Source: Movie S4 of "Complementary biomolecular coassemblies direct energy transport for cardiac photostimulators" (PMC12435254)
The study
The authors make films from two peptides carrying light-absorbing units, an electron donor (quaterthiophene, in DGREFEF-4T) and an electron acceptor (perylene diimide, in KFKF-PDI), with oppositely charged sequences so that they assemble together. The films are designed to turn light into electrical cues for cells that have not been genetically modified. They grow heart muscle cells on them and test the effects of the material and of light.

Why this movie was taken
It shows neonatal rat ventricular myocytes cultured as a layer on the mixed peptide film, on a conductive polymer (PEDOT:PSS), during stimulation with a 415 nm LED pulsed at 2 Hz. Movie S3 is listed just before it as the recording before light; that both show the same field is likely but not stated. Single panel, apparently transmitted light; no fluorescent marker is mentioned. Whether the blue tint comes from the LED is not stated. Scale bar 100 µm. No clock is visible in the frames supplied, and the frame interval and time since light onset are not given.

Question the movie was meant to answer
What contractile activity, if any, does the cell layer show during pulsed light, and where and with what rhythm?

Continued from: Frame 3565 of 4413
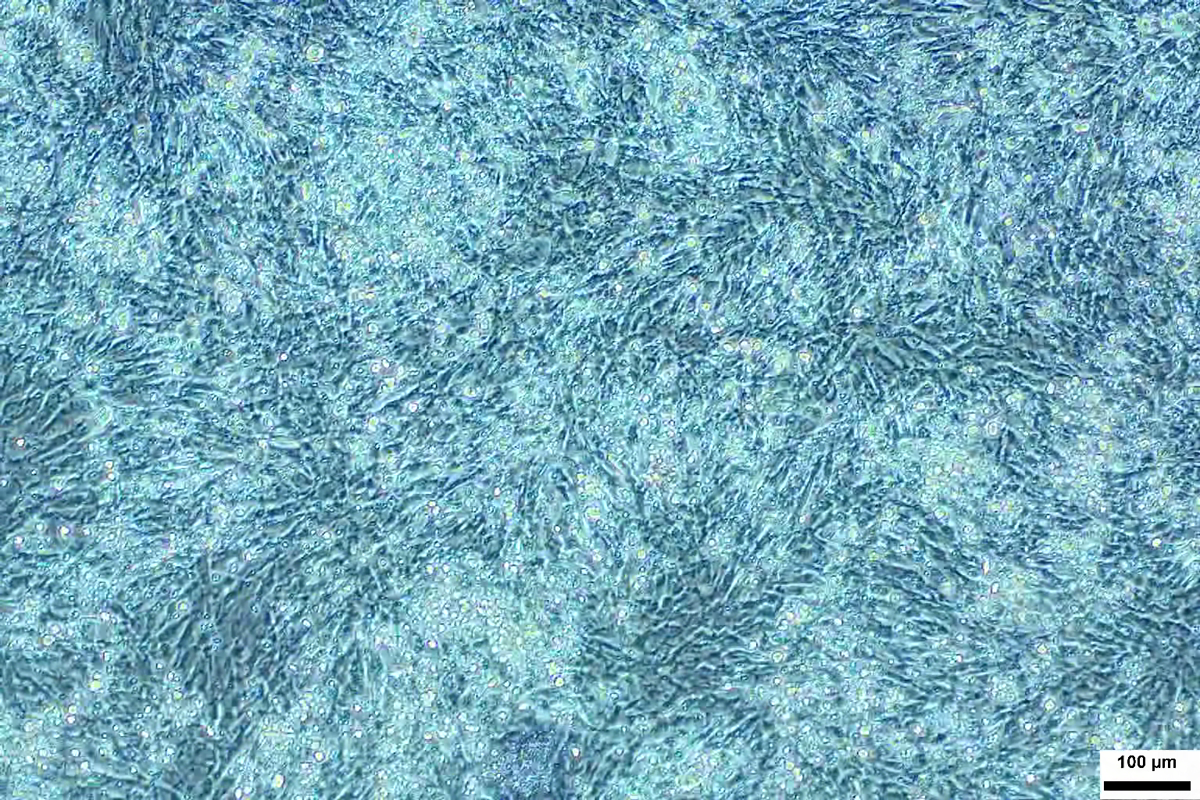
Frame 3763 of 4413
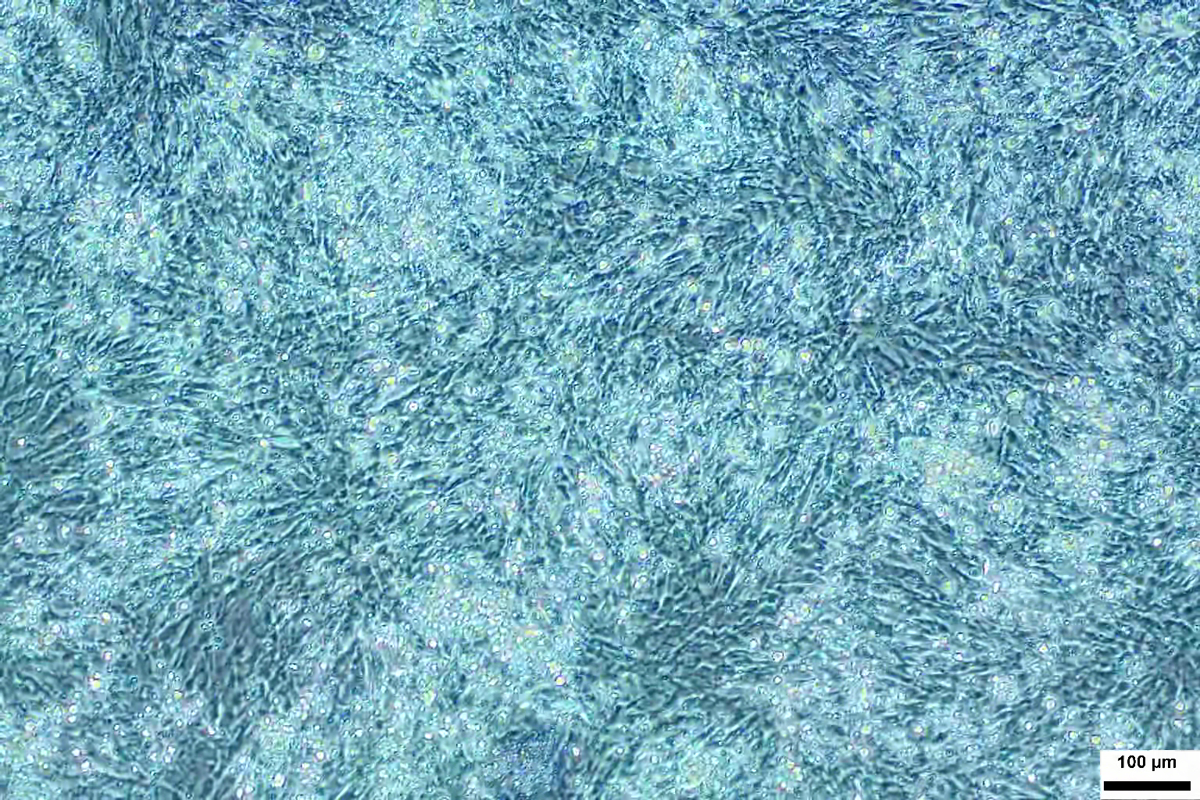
The myocyte sheet rests through a pulse near frame 3601 and then contracts again, displaced across the field near frames 3657, 3697, 3705 and 3753, with relaxed looks between. The first contraction comes with no flash on; those near 3697 and 3705 overlap or follow one. Cells on either side of a flash's edge behave alike, and the edge reflects exposure timing, so it doesn't separate stimulated from unstimulated cells.

The size and pattern of movement remain much as in earlier runs. The sheet shows neither growing force nor fatigue under continued pulsing.

The direction of the film's photoresponse may matter as much as its size. Negative charge gathering in the cleft beneath a cell would tend to depolarize the membrane facing the film, whereas positive charge would hyperpolarize it and move sodium channels further from threshold. Which occurs here is unknown, and because the upper membrane tends to shift the opposite way, the net effect could be small. This is a guess.

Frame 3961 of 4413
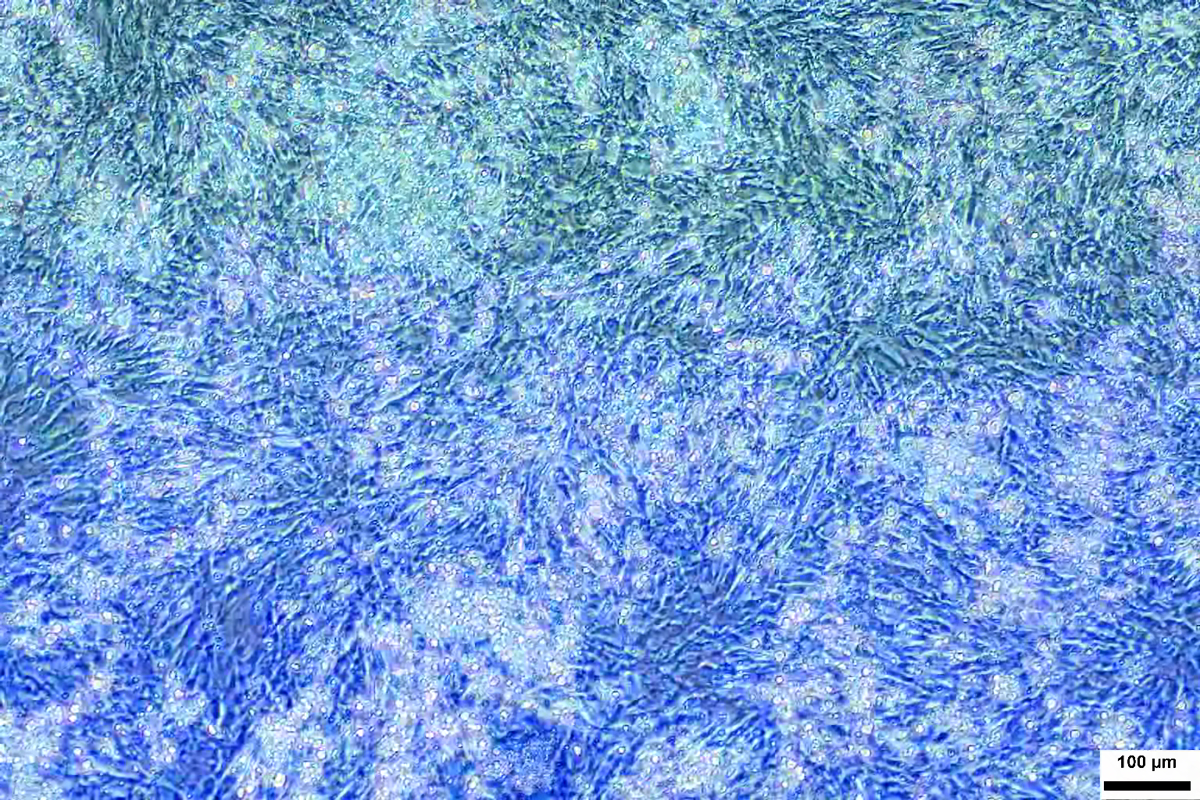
The myocyte sheet gives a last contraction of its run near frame 3777, during a flash, and then rests to the end of the interval. Pulses near frames 3865 and 3953 meet relaxed cells, and bundles, fans and mixed patches keep their arrangement through both. The partial flash at the end fades across continuous bundles without bending them, so it again reflects exposure timing.

The same kind of flash therefore finds the sheet contracted once and at rest twice. The state of the cells, and not the flash, decides whether movement is seen.

Heating remains a possible way for light to act, since modest warming usually speeds spontaneous beating in heart-cell cultures. No steady shortening of the rests between runs is apparent so far. In a related quaterthiophene-peptide hydrogel, the same wavelength and pulse rate caused no significant change in well temperature (PMC13614055). Temperature isn't measured here.

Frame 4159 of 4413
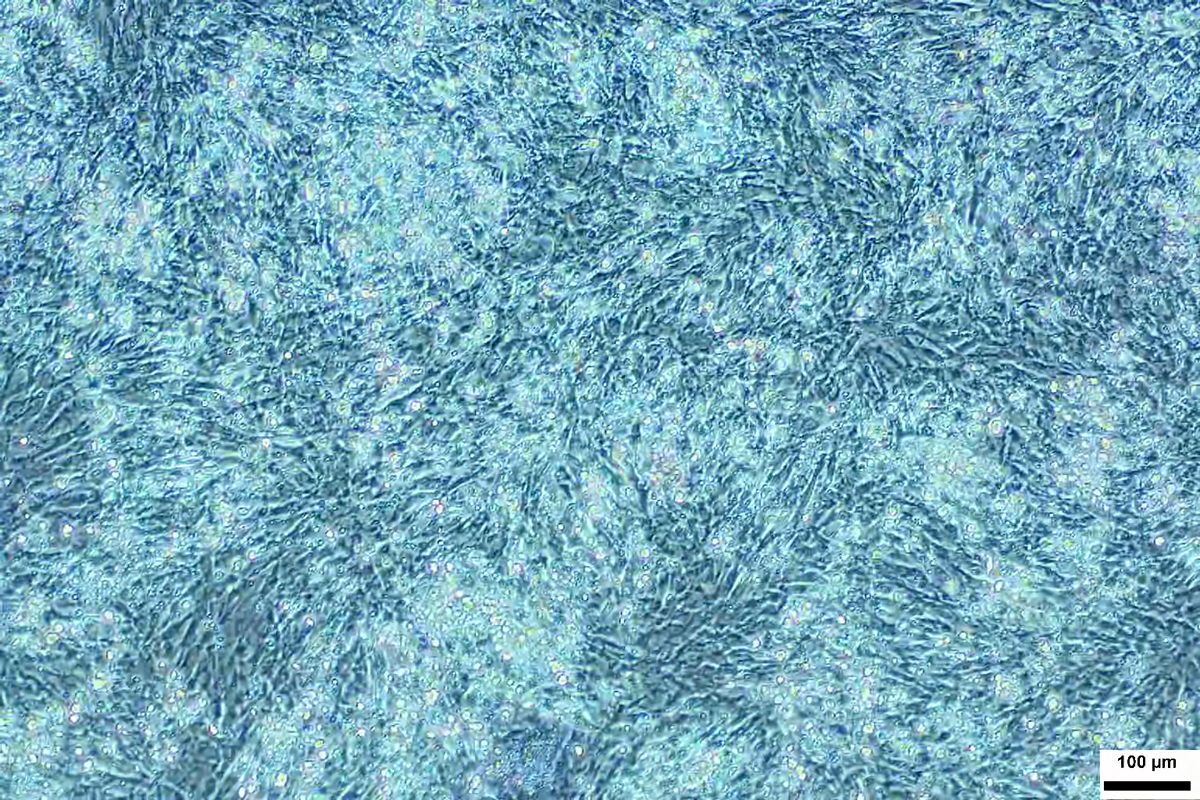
The myocyte sheet contracts again after its rest. The whole field is displaced at three successive looks near frames 3993, 4001 and 4009, and once more near 4073 and 4121, before relaxing through the pulse near frame 4129. The layer remains attached and relaxes to its earlier arrangement, so pulsed light has caused no visible contracture.

Runs have started at fairly even intervals, averaging about 330 frames, against 88 frames between pulses. Light need not trigger one beat per pulse to matter: in spontaneously active myocytes a small depolarization can bring the next action potential earlier, or steady the rhythm, without locking it to 2 Hz. In the recording before light, which shows the same field, the sheet already contracts in such runs with the same pattern of movement, sparse and irregular at first but nearly as closely spaced in its second half.

The rhythm is therefore probably spontaneous. Whether light makes it steadier can't be settled from one recording of each kind.

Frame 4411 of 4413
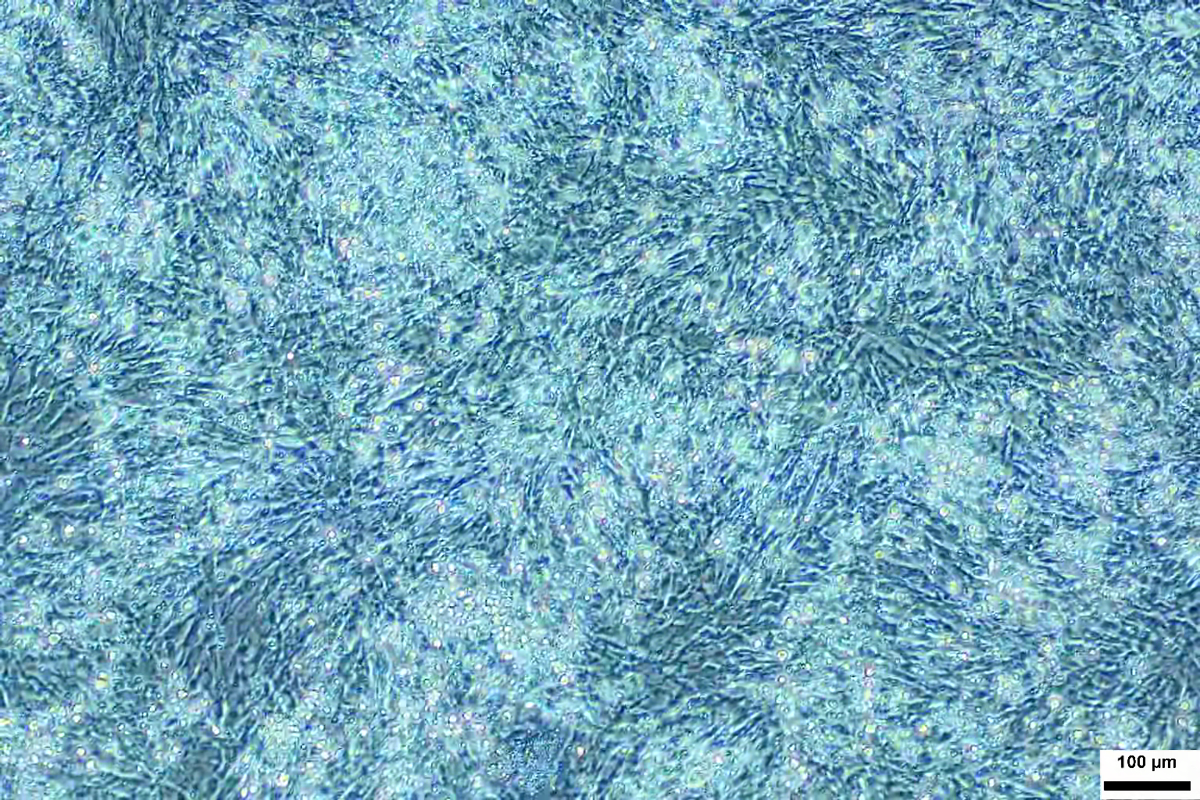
The myocyte sheet rests through pulses near frames 4217 and 4305 and then contracts once more near the end, displaced at five successive looks from about frame 4361 to 4393 and back at rest by 4401. This is the longest unbroken contracted stretch at these looks. It could be one sustained contraction, or beats that happen to fall in step with the looks, and its full relaxation means it isn't contracture.

Faint pulse light along cell edges may be carried forward by video encoding, so it doesn't time a response.

Across the recording the sheet contracted in about fourteen separate runs, each across the whole field and with much the same pattern, and each followed by rest. Contracted looks fell at all points of the pulse cycle. Apart from a shared drift of about 20 µm, the tissue ended without measurable lasting shortening, loss of alignment or detachment. This argues against gross phototoxicity or severe calcium overload over this period, though not against subtler injury. Voltage or calcium recording would show whether pulses change the membrane below threshold.

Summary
Neonatal rat heart cells form a confluent sheet of bundles and fans, interspersed with patches rich in round, refractile bodies. The sheet beats. In about fourteen runs, starting near frames 25, 369, 665, 1001, 1305, 1617, 1945, 2321, 2681, 3017, 3353, 3657, 3993 and 4361, the whole visible field is repeatedly displaced and relaxes, then rests for roughly 200 frames. Typical movement is about 1 µm, with 2–4 µm in a few patches, mostly rich in round bodies.

LED pulses are present from about frame 73 to the end, one about every 88 frames. Separately, all landmarks drift together by about 20 µm. After allowing for this, no lasting shortening or detachment is measurable.

In such cells generally, depolarization admits calcium, calcium release drives myosin, and gap junctions spread excitation. The film's effect on membrane voltage isn't measured here.

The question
The layer contracts across the whole visible field, in runs starting 334 ± 24 frames apart, close to once per four pulses. It isn't paced one-for-one. Contracted looks occur at all points of the pulse cycle, and each rest spans two or more pulses without a visible twitch. Starts of runs show a loose phase preference (14 starts), too weak to establish triggering.

Movie S3, before light, shows the same field. It already contracts in runs, with nearly the same map of displacement (correlation 0.93). Its runs are sparse and irregular at first but about 310–440 frames apart in its second half. Light may have steadied the rhythm, but one recording of each kind can't separate that from the culture's own settling. The glass control during light (Movie S6) shows only occasional, much smaller movements.

Real times and the beat rate within a run stay uncertain. I examined every eighth frame. If the LED runs at 2 Hz, the flash pattern allows either about 176 frames per second or slower rates such as about 15. The slower rate is likelier, because cells alternate between fully relaxed and fully contracted at adjacent looks; runs would then start about 23 s apart.

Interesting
1. Activity comes in runs separated by rests. Bursts with pauses occur in other neonatal rat monolayers without light (PMC4452796). A pacemaking or re-entrant source that stops and restarts could explain it. I'm confident of the runs, but not their cause. Voltage mapping over a wider field would test it.

2. The same patches move most in every run and before light, while the cores of many fans move little. Balanced pulling within fans, loosely held patches, or differing myocyte content could explain this. Confidence in the map is high, in the explanation low. Traction-force imaging with α-actinin, vimentin and connexin-43 staining would test it.

3. Resting, contractile cells ignore pulses. The film's push is probably below threshold, but might still advance or steady spontaneous beats. Confidence is moderate. Varying light intensity and pulse rate in the same field, with voltage imaging and light-without-film controls, would test it.

